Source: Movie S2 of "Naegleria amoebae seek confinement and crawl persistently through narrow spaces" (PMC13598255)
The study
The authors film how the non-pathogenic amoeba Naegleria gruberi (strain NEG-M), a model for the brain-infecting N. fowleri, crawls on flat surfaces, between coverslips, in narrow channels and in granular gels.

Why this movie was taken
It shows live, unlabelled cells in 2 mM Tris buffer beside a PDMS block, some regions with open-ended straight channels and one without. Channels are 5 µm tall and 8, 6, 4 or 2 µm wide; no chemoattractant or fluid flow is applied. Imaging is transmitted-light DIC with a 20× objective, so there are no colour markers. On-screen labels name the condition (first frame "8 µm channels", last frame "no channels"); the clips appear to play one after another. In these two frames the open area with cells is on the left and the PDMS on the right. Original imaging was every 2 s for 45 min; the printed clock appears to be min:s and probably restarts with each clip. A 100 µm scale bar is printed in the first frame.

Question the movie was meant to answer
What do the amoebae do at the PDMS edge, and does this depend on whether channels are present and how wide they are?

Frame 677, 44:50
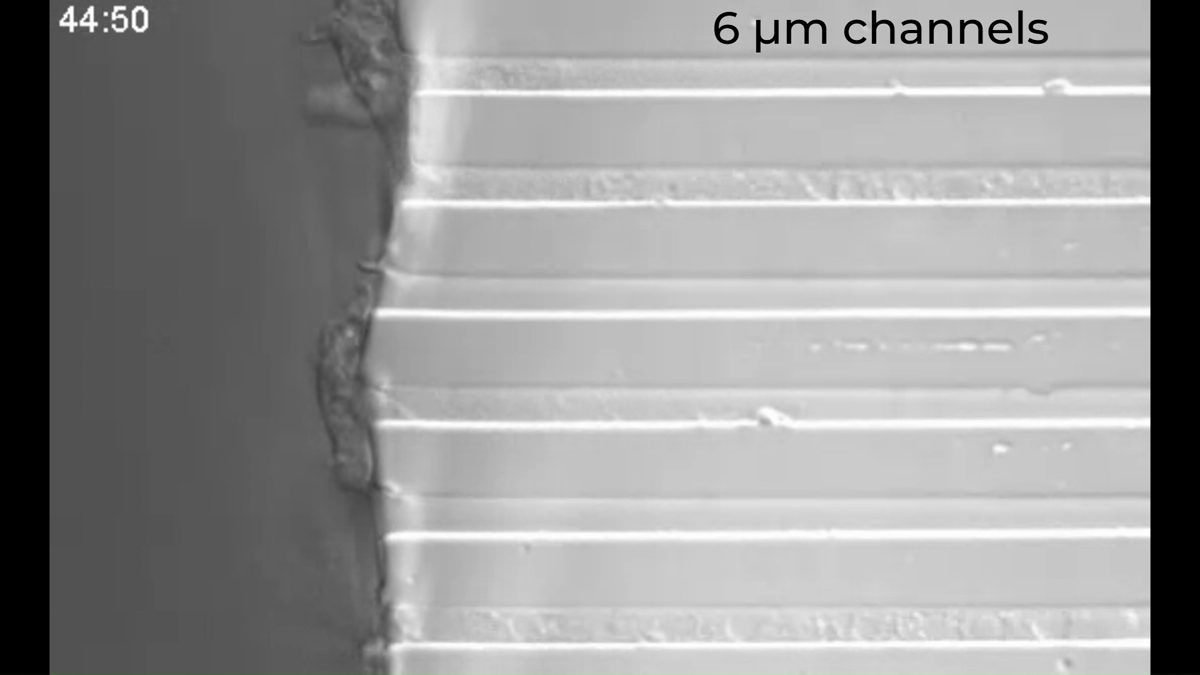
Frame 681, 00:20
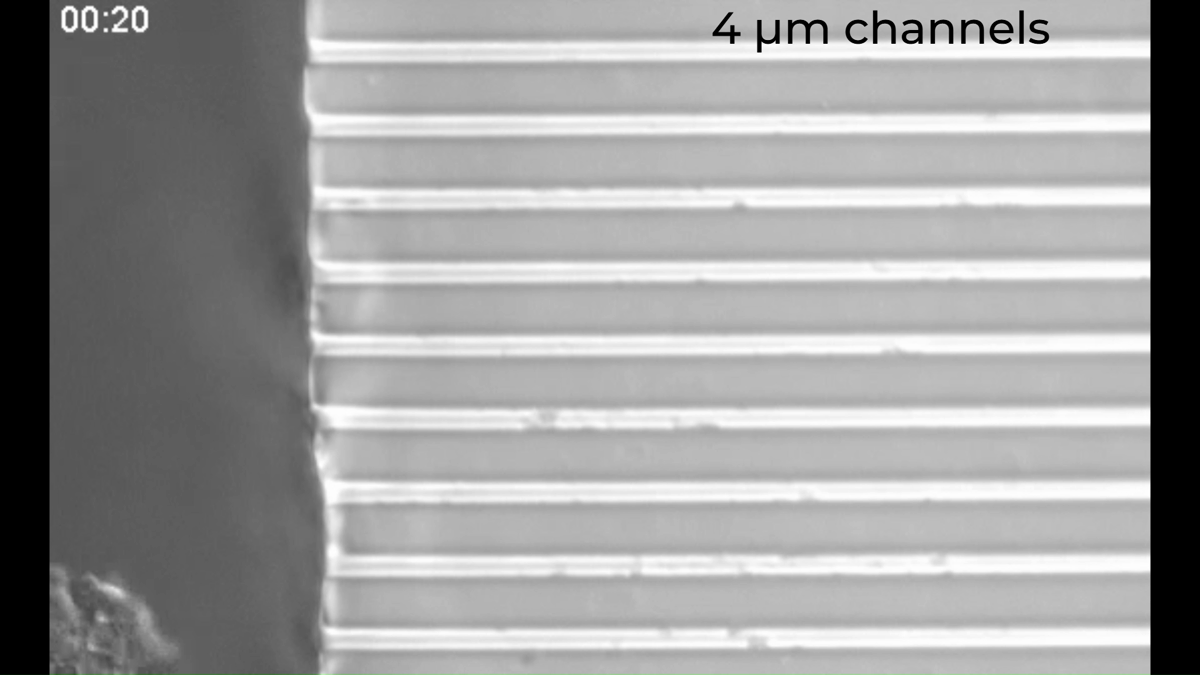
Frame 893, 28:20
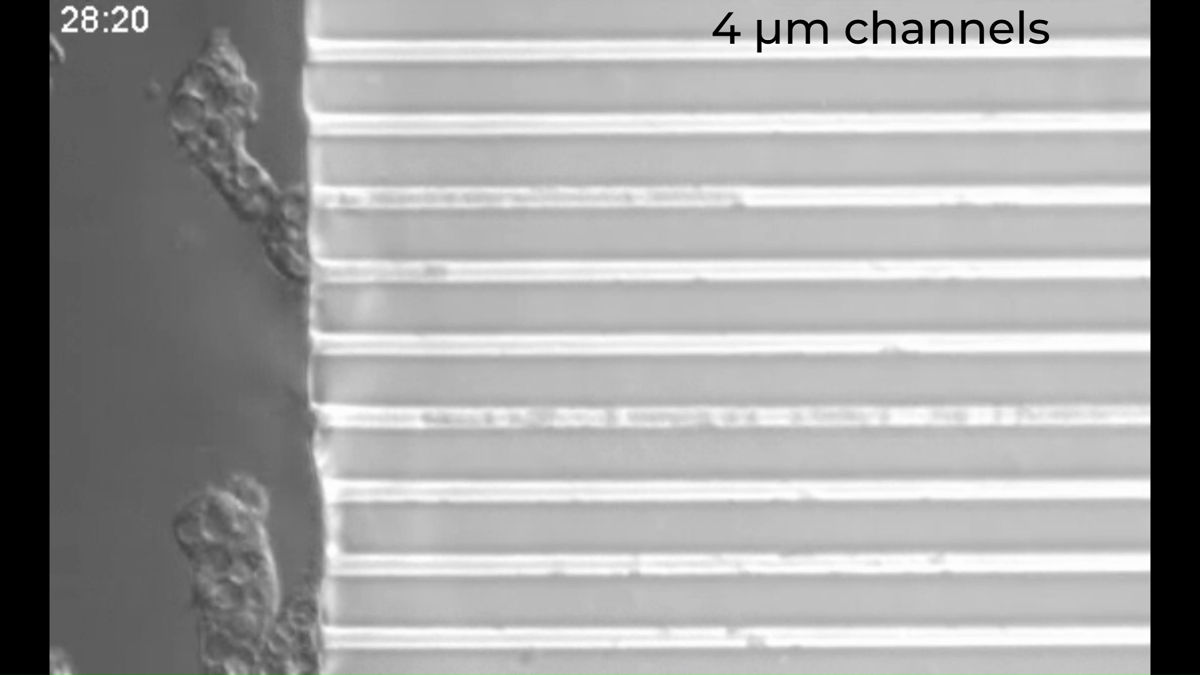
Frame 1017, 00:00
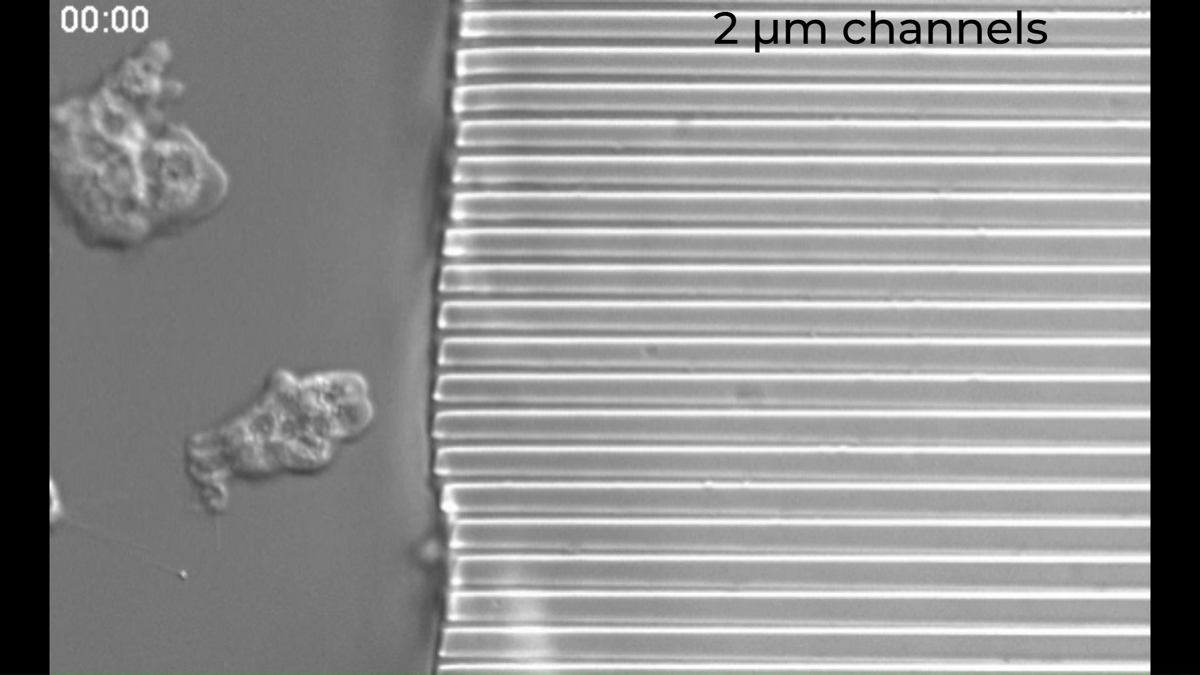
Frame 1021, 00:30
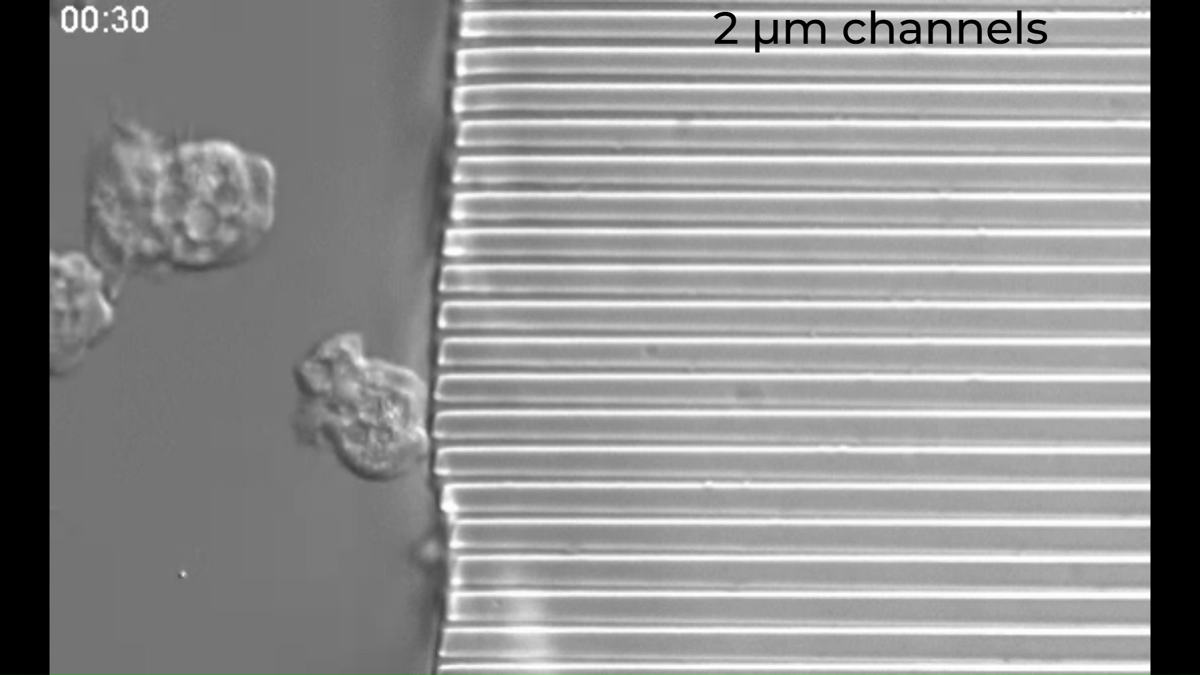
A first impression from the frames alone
Two matched fronts become unequal, and the longer side is the one that becomes occupied. At 19:10 cytoplasm reaches roughly 40 µm into both neighbouring channels beside one visible wall-bound body, and at 25:40 both reach about 36 µm (rough contact-sheet estimates). By 28:20 the split is about 73 against 22 µm. By about 31:00 a whole body is inside the third channel, the longer side. Summed length stays near 70-95 µm while the partition changes. If one cell feeds both, the fronts behave like connected arms sharing a limited supply, balanced for minutes before one wins. That would be symmetry breaking before commitment, by hydraulic exchange or competition for actin or cortex. The frames are sparse, and an elongated second body near the wall at 28:20 could supply one channel.

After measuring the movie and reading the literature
One amoeba's two arms twice retracted together
In one amoeba reaching into two neighbouring 4 µm channels, both arms twice snapped back together while the body outside swelled, and only in the last few minutes did one arm shrink as the other grew and the cell crawled in.

An amoeba at several channel mouths has to stop exploring and pick one. The first reader saw two matched fronts become unequal and proposed arms sharing a limited supply. The quoted lengths are about right; the dynamics between those sparse frames differ.

What this movie cannot test comes first. There is no membrane, actin or pressure marker, and the cause of any retraction is unknown. The pattern below was seen clearly in 1 of 3 bodies that fed two channels.

In that cell, a single forked body pushes one arm towards each mouth at frames 799-802. A second cell touches it only at about 889, after the lengths have parted. Kymographs show both arms lengthening and twice snapping back together: their sum drops from 78 to 45 µm and from 92 to 42 µm. Step changes over frames 820-868 correlate at +0.85; 0.2% of unrelated windows reach that, although the level correlation of 0.77 is reached by 11%. The body's outline swells as the arms retract (step r -0.90, level r -0.56). This fits one shared cytoplasm. A cell-wide contraction is a guess. Arms in neighbouring channels 5 and 7 collapsed close to the two events, so contact or a local disturbance remains a rival; others kept lengthening, which argues against a whole-field artefact.

Competition of the reader's kind appears late at most. From 868 to 883, channel 3 goes from 31 to 57 µm while channel 4 falls from 36 to 4 µm, with the total including a probable third arm at 79-87 µm. That is six points chosen after the fact, step changes are not anticorrelated, and both arms grew again after 883. Channel 4 was the longer arm at 865-868, so early length did not foretell the outcome.

The other bodies limit the claim. In 4 µm channels 6 and 7, arms matched within 2 µm for about four minutes, then retracted separately, and the longer lost. In 6 µm channels 4 and 5, the longer was entered without large joint retractions. So the longer arm won in 2 of 3.

The paper reports protrusions into one or more channels and time protruding before entry, but not arm lengths in the passages read; the Fig. 3 image was unavailable. Late, unpredictable choice between fronts is known in neutrophil-like cells (PMC10150694), and antiphase seesaw competition in macrophages and endothelial cells (PMC12757058). What is left as new is joint retraction before the choice, in one Naegleria cell. The 2 s frames and more two-channel cells would settle whether it is general.

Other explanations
1. Two cells supply the two channels. Against: one forked body at 799-802, one outline spanning both mouths through 883; the newcomer touches at about 889, when lengths are already 66/16 µm. About 5%.
2. Contact with the newcomer causes the split. Against: divergence begins at 868-874. It may have hastened loss of ch4 (20 to 2 µm, 892-895). About 10%.
3. Limited supply shared between arms throughout (the reader's reading). Against for 799-868: positive correlation, sum varies over twofold. Compatible with 868-883 only.
4. Neighbour contact or a local disturbance triggers both joint retractions. For: ch5 and ch7 arms collapse at nearly the same times, and at 829 the body spreads to ch5's mouth. Against: ch7 and ch9 lengthened through the first event, ch6 and ch9 through the second. About 20%.
5. Independent extension-retraction cycles, synchrony by chance. Single arms in ch2 and ch9 do collapse; ch4 and ch7 reach step r 0.57. Against: step-r null. About 15%.
6. Whole-field stage, focus or flow event: the arms that kept lengthening argue against it. About 3%.
7. Nuclear position or channel defects choose the winner: cannot tell.

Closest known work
Nearest: PMC10150694 (passages opened). Neutrophil-like cells at bifurcating channels form competing fronts, commit late and randomly without amplifying early asymmetry, linked to stretching; a losing edge retracts fully. Same: late choice, early asymmetry not predictive, full retraction. Differs: chemotaxing cells at one fork.
PMC12757058 (passages opened): macrophages and endothelial cells on hexagonal networks, antiphase seesaw oscillations of competing arms, generalising a single-junction model (Nat. Phys. 2024, not opened). Same: multi-arm decision. Differs: adhesive cells, antiphase actin activity.
PMC7265309 (abstract only): dendritic cells retract competing protrusions via microtubule/RhoA control.
PMC13598255 (opened): source.
LEFT AS NEW: two joint, in-phase retractions of a Naegleria cell's arms before the choice, in 1 of 3 bodies.

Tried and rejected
A first tracker with a 50 px gap limit lost the ch3 tip at frames 838-847 and gave a false negative correlation; the kymograph overlay supported the wider limit. Rejected: constant summed length throughout; "longer arm wins" as a rule; the newcomer as source of either front. Ch6/7 was tested for the same coupling: early step r 0.91, mid -0.04 (757-790), late level r -0.83 but step r -0.03, sum varying 44-89 µm (832-862), so neither joint retraction nor conserved exchange. Clock cropping failed; times use printed clocks in a check. 6 µm fronts were judged by eye from kymographs and frames. Body area from 886 on was excluded because the mask merges with the second cell.

